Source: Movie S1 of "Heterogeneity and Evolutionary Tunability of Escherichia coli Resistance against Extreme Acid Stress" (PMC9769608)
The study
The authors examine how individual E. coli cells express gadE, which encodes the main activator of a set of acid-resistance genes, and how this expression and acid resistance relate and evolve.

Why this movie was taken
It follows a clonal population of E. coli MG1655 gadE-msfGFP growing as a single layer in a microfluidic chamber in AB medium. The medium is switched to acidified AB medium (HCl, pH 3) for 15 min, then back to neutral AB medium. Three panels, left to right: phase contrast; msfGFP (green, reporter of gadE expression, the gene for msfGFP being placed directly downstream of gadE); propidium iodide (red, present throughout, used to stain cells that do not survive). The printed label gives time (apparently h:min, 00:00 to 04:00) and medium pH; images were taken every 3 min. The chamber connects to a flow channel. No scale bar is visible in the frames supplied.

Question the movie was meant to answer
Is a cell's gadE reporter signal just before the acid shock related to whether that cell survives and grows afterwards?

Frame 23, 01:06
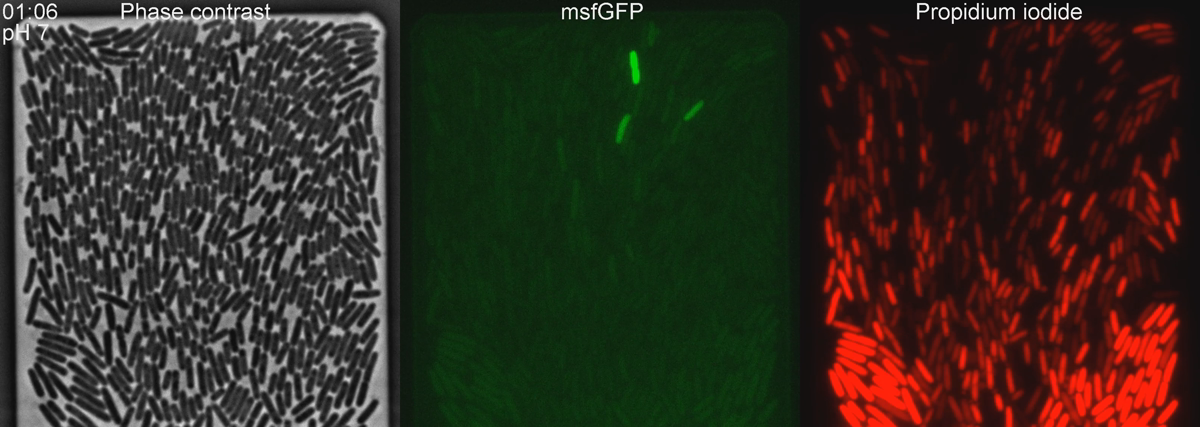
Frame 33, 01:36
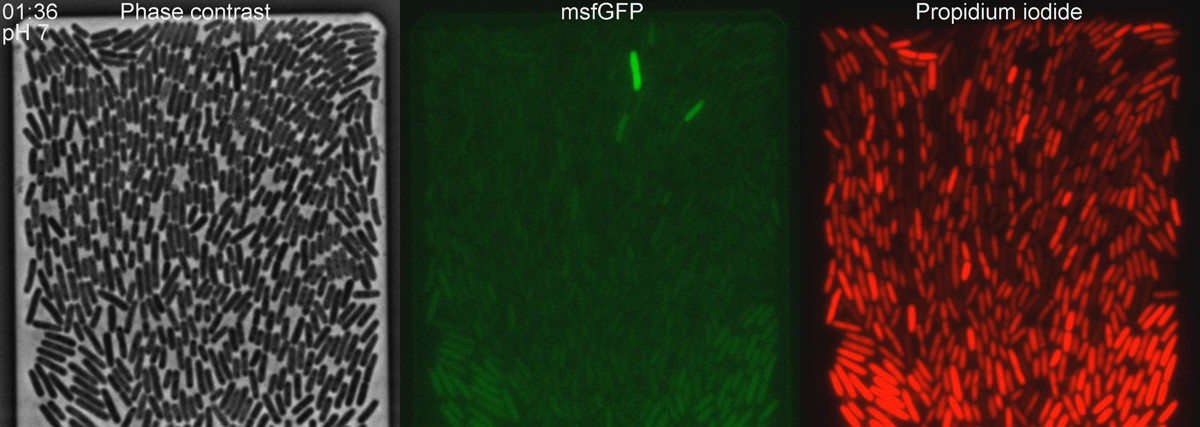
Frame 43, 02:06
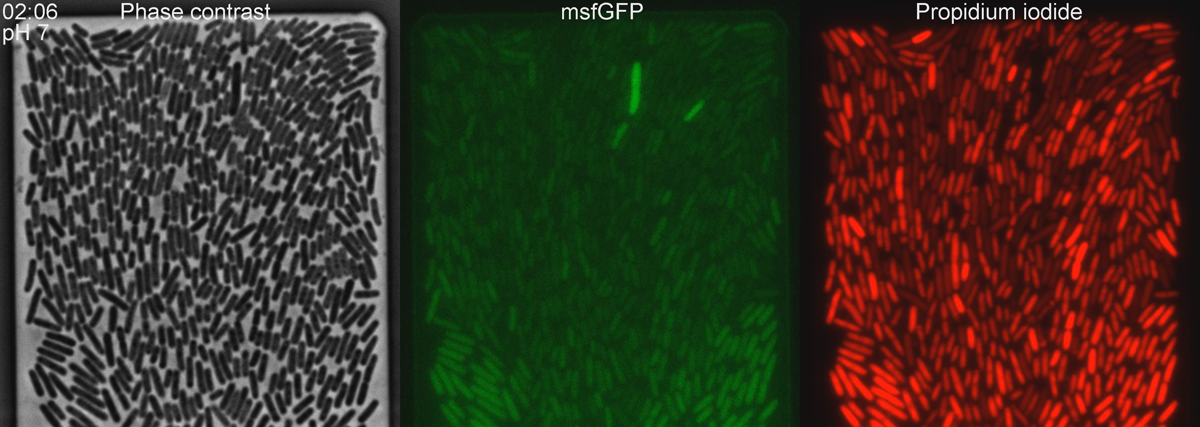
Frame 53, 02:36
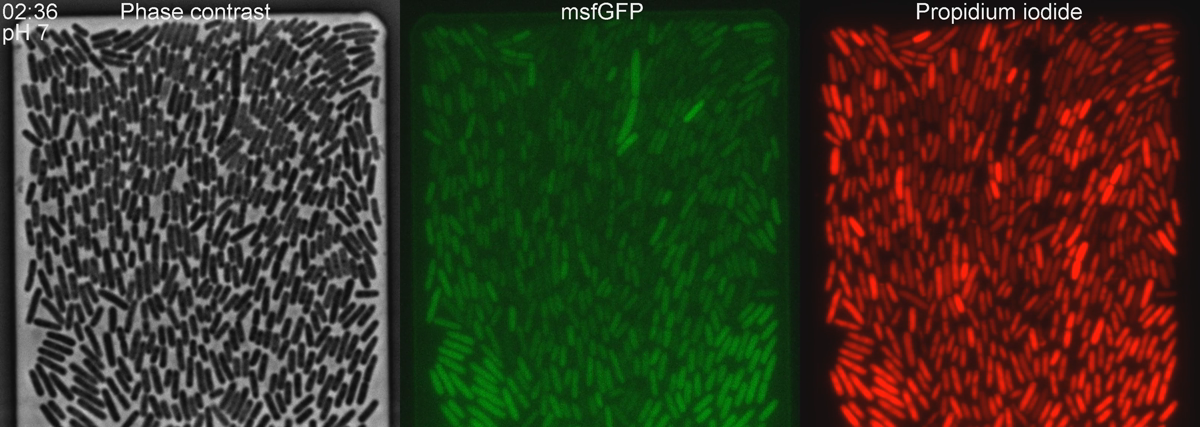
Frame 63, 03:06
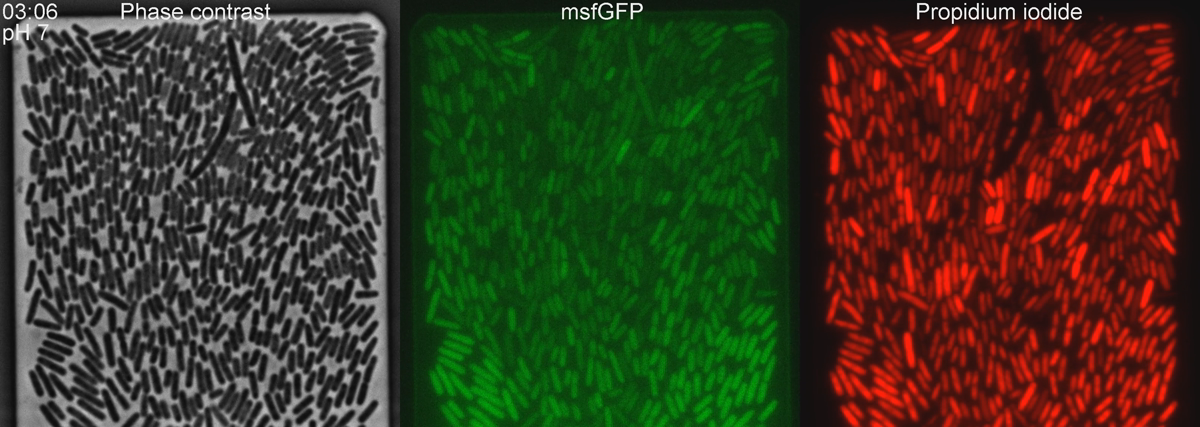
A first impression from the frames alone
Propidium iodide staining appears to spread sideways from one focal cell through a clump of adjacent dead-looking rods. Seen: one cell not bright at 01:12 is very bright and rather plump by 01:21. The rod beside it brightens by about 01:48-01:54, a cell just below by 02:06, and further parallel rods on the same side between 02:21 and 02:54, until about four or five touching cells form the brightest local patch. The patch then fades after about 03:15, while equally deep cells nearby stay weakly stained. The notes describe abrupt late staining of individual cells but not this order. Known: propidium iodide reports envelope breach and nucleic acid binding. Inference: one cell's failure may raise its neighbours' chance of failing, through released enzymes, toxic contents, phage or a lost mechanical support. Shared ancestry, local dye supply or chance clustering could give the same picture; neighbours across files are probably less closely related than cells within a file.

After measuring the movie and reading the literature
Neighbouring dead bacteria stain late, but not contagiously
After an acid shock, a small group of touching bacteria took up a death dye one after another, but across this one chamber a cell was no more likely to stain just after its side neighbour did (16 of 120 late stainings followed a neighbour's, as chance predicts), so the apparent spread is more likely a pocket of late-staining cells than death passing between them.

Two limits come first: there is one movie of one chamber, so repetition cannot be tested, and the clump's ancestry could not be traced.

The reader's clump is real. About six touching rods become a bright patch over frames 25-57, beginning with one plump rod that flares at frames 25-27. But the order is not a creeping wave. The left neighbour ramps up, the rod below jumps near frame 42, then the outermost left rod (about 50), the rod to the right of the focal cell (about 52, a 75-minute wait) and last the rod lying between the left pair (about 55). The patch does not clearly fade.

I asked whether contact matters across the chamber. Frames were registered by optical flow, rods traced as centre lines, and each given a time of late dye step. Among 178 segments that held out past the first wave, 120 later stained. Just after a side neighbour's step they did so at the background rate: 16 events in 724 exposed segment-frames against 104 in 4672, ratio 0.99, null 0.55-1.56. Of 45 side-touching late pairs, 17 fell within 30 minutes, 16.2 expected.

Some results lean the other way. In the upper half 14 of 28 pairs were close in time against 9.4 expected (p=0.051), while the lower half, where the clump lies, had too few (2 of 14). Hold-outs alone give p about 0.10. The pair test would find contagion at half of contacts in 88% of trials, at 15% in only 22%. Strong spread is unlikely; weak spread is open. The test does detect concordance in end-to-end pairs (19 of 23); in the 10 that are clearly separate rods it holds for the count (8, p=0.007) but is borderline for the mean gap (p=0.051).

Most rods redden in a first wave. Of 177 dim segments 121 step up later, against 15 of 327 red ones, partly by definition. Dim lies beside dim (r=0.27 for touching sides, nothing at the second neighbour), partly through optical spill. A pack of hold-outs failing at separate moments would look like a spreading focus. Why they hold out together is untested.

The paper says virtually all nongrowing cells became transiently stained between 0 and 4 h; Fig 3A shows mixed brightness. Neither gives onset times or neighbour effects. Late dye entry with lineage-clustered fate is known in streptomycin-treated E. coli (PMC3527273). A real local sequence, an unsupported contagion reading, low interest.

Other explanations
1. Contact-spread failure (enzymes, phage, toxic contents, lost support): for, the sequence in one clump, upper-half p=0.051 (14 of 28 pairs) and hold-out p about 0.10; against, at-risk ratio 0.99 (16 of 120 events exposed), out-of-order staining and a 75-min wait by an adjacent rod. Strong contagion unlikely, weak not excluded; about 10%. The stained rods stay as rods in phase, which does not favour phage bursting; phage itself untested.
2. Shared ancestry: for, 8 of 10 clearly separate end-to-end pairs concordant (p=0.007; mean gap p=0.051); against, clump members lie side by side and lineage was not traced. About 10%; may explain part of the hold-out packing.
3. Mechanical push from the growing lineage: by eye its tip nears the clump only late (frames 70-80), after the clump stained. Excluding the area round the lineage leaves no effect (39 pairs, 16 vs 16.3, p=0.61). About 3%; not measured directly.
4. Dye supply or chamber gradient: staining has a depth trend (rho -0.26), but tests were depth-stratified and red and dim rods are interleaved. About 2% as sole cause.

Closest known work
Nearest opened: PMC3527273 (passages): E. coli under streptomycin; propidium iodide signal comes >5 h after growth arrest but eventually marks all arrested cells, and stress fate clusters in sub-lineages. Same: delayed staining, kin-linked fate. Differs: antibiotic, microcolonies, no side-neighbour timing test. Left as new: only the contact-timing test (null) and the side-neighbour sharing of hold-out state in one acid-shocked chamber.
PMC9769608 (opened): same movie; staggered transient staining stated, no spatial analysis.
PMC5007472 (passages): perfused propidium iodide in microfluidics; heterogeneous staining, no neighbour spread in passages read.
PMC12663178 (passages): radial dye uptake in an E. coli monolayer from an external bubble collapse.
Search hits not opened: PMC7438516 (dead cells release AcrA that protects neighbours), PMC6298785 (LL37 absorption spares others), PMC4834629 (explosive lysis in Pseudomonas). Eight searches returned no report of contact-spread permeabilisation after acid.

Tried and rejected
Phase-only segmentation and a joint threshold tree missed cells in tight packs. Red-jump maps without motion correction gave false events near the growing lineage; motion-compensated jump maps still fragmented cells and served for the quality mask. The final tests used oriented-ridge centre lines in registered frames, which include some false or split segments, so the clump was also read by eye and by profile. In a check thresholds, quality masks and depth halves were varied: no side-contact excess overall; the upper half was borderline (p=0.051) and the lower half went the other way. Ancestry was not traced because of the focus change and movement around the shock (frames 10-20).

